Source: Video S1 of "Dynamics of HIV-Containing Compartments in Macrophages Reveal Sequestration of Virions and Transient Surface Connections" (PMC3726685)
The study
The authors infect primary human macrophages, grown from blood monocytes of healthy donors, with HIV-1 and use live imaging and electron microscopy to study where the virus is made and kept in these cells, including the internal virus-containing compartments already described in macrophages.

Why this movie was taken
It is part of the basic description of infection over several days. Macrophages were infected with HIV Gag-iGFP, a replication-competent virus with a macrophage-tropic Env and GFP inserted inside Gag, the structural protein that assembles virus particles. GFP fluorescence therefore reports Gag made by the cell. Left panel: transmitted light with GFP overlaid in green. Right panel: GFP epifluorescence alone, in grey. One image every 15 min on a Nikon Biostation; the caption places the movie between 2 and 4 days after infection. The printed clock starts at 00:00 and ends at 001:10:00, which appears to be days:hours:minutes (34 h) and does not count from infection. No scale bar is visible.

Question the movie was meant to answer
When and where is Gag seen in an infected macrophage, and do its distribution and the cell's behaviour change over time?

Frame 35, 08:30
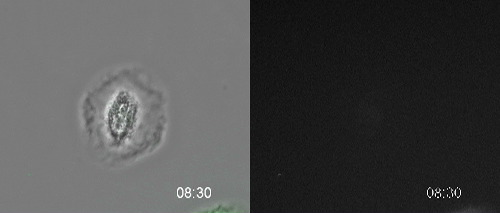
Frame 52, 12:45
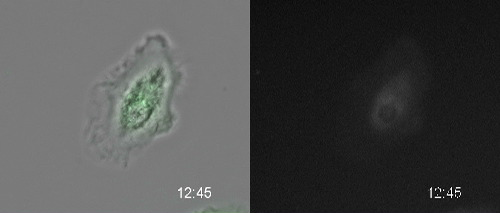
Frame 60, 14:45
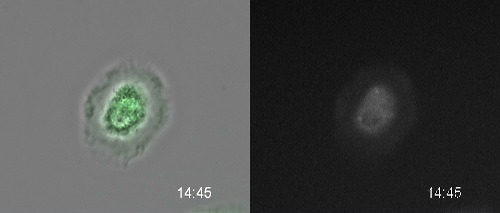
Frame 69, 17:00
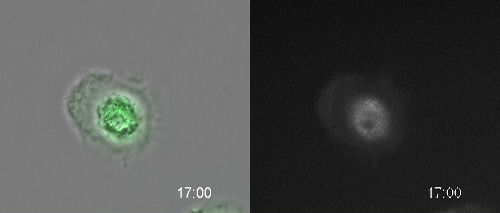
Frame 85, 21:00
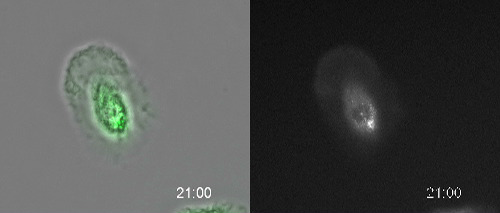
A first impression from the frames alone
Gag stays diffuse for about nine hours, then turns punctate on one flank once its rise has slowed. Seen: Gag-iGFP rises from about 08:15 and is a diffuse haze through 15:30. It is only slightly grainy at 16:30-17:15, with grains scattered round the body. By 18:15 bright puncta line one flank beside the nuclear zone. Earlier notes record that total Gag growth slows after about 16:00, so local concentration appears near the end of the fast-rise phase. Known: Gag multimerisation on PI(4,5)P2-rich membrane depends on concentration. Inference: the cell may cross an assembly threshold, or may have to build or recruit a permissive membrane first, and one site then captures Gag ahead of the rest. Early small assemblies could be hidden under the diffuse haze, so the true lag may be shorter.

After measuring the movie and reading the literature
HIV Gag spreads hours before forming bright spots
In the one infected macrophage filmed, the HIV building protein Gag fills the cell as a smooth glow for about nine hours before bright clusters form on one side, with faint specks a few hours earlier; the authors already report this kind of delay from 14 movies.

What cannot be tested comes first. This is one cell, without a compartment marker, and no other supplied movie covers onset (0 of 2 opened). Neither an assembly threshold nor the identity of the puncta can be established here.

What is seen agrees with the first reader, with one correction of order. Whole-field Gag-iGFP leaves baseline at 08:30. Its rise slows at 15:30 (15:15-15:45), to about a third of the earlier rate. In 16 of 16 frames between 10:30 and 14:15 the cell body has no speck above five times measured noise; weak ones begin at 14:30-14:45, and are in every frame from 15:45. At 14:30 total Gag is about 54% of its later level. Strong spots, above eight times noise, are absent through 17:15 and present in 9 of 9 frames from 17:30 to 19:30. So specks were visible before the slowing, and only the bright phase follows it, by about two hours.

How firm are the absences? With the same detector, added spots as bright as the later ones (0.9x body mean) are found 89% of the time at 10:30 and always from 11:00. Fainter ones (0.3x), like the first real specks, are found only 53% of the time at 13:00 and 90% at 14:15. Bright puncta were truly absent early; faint specks may simply have been hidden, as the first reader suspected.

The bright spots lie lower-right in 18 of 18 frames from 17:30 to 21:45 (p = 0.0001 by run rotation, p = 0.044 for the first nine), and the bias is gone by 29-32 h. Most single frames fail the test alone. During those 18 frames the spots lie opposite the lamella, but in the next 11 frames only 1 does, so a general link to the cell's rear is not supported.

The source paper already reports the sequence. Figure 1A uses this cell, and the text gives 14.5 +- 4.5 h between cytosolic Gag and compartments in 14 movies; this cell is near the short end. The authors attribute the delay to Gag reaching or forming compartments. They plot no Gag trace, slowing or flank.

Of the possible causes, matrix-restrained, concentration-dependent membrane binding has support in T-cell lines and a cited threshold. Against it, HeLa assembly rate does not follow Gag level, and here the bright phase arrives while total Gag changes little. Gradual growth of small assemblies is nearly as likely. Building membrane first is less likely, given compartments in uninfected macrophages; Siglec-1 recapture remains open.

The finding is real but ordinary: a described lag with kinetic detail from one cell.

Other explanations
Shares overlap, as several can coexist.
1) Growth of visibility (about 40%, raised after): small assemblies exist early and grow or fuse until resolved. For: 0.3x spots are mostly invisible before 13:00; specks brighten gradually. Against: bright late-type spots (0.9x) would be seen from 10:30-11:00, so real growth does occur at 17:30.
2) Permissive membrane must be built first (about 15%). Against: PI(4,5)P2-positive IPMCs in uninfected macrophages (PMC3751737), in 14-day cultures. Recruitment or enlargement untested.
3) Recapture of released particles through Siglec-1, over minutes to 6 h (PMC5298340) (about 20% contributing). Untested; peripheral particles not resolved.
4) Focus or rounding artefact (about 5%): body area falls from about 2,450 to 1,250 px, concentrating haze; but sharpness is steady and relative spot contrast rises.
5) The slowing of total Gag may be release, turnover, bleaching or lower synthesis; its timing relative to puncta may be coincidence. Untested.
6) Flank follows cell polarity (rear of the cell). For: opposite the lamella in 18 of 18 frames 71-88. Against: 1 of 11 in frames 89-100 and mixed later, when the lamella swings and spots do not follow. A position fixed in the body, such as one pre-existing compartment, fits that better, but is untested.

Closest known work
Nearest: PMC3726685 (source, opened): same cell, same diffuse-to-compartment order, lag in 14 movies. Left as new: only a descriptive trace for 1 cell (break at 15:30, bright puncta from 17:30, temporary one-sidedness).
PMC4472667 (passages opened): matrix-dependent 6-12 h delay between late gene/Gag expression and virion output; T-cell line, readout is release.
PMC11607699 (passages opened): inducible Gag-GFP THP-1 macrophages, homogeneous first, clusters at 72 h, blot plateau at 72 h; not single-cell kinetics.
PMC2766258 (passages opened): HeLa; long cytosolic phase possible, rate independent of Gag level.
PMC6123448 (passages opened): cites near-micromolar threshold.
PMC3751737 (passages opened): PI(4,5)P2 compartments exist in uninfected macrophages.
PMC5298340 (passages opened): Siglec-1 uptake forms the VCC.
PMC2267008 (passages opened): live Gag in macrophages, no data before 20 h.

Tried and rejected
- First spot detector used an assumed gain; replaced by a noise law measured on diffuse frames.
- First injection test used that laxer law; rerun lowers recovery, e.g. 0.5x at 11:15 from 91% to 38%. The claim that early faint specks were absent was dropped.
- Pooled flank null treated frames as independent; lag-1 correlation is about 0.3, so a run-rotation test replaces it. The earlier weak leftward bias in frames 64-70 did not survive (p = 0.35).
- First lamella test said spots and lamella point the same way; uneven background caused this. It failed on frames where the lamella is plainly up-left; with flat-field subtraction it matches frames 70, 74, 85 and 133 and gives the opposite answer.
- Automatic nucleus location unreliable; no nucleus-relative claim kept.
- Mean body intensity as Gag level rejected because the body shrinks.
- 'Four times slower' corrected to 3.3-3.6x (4.6x with a longer window).

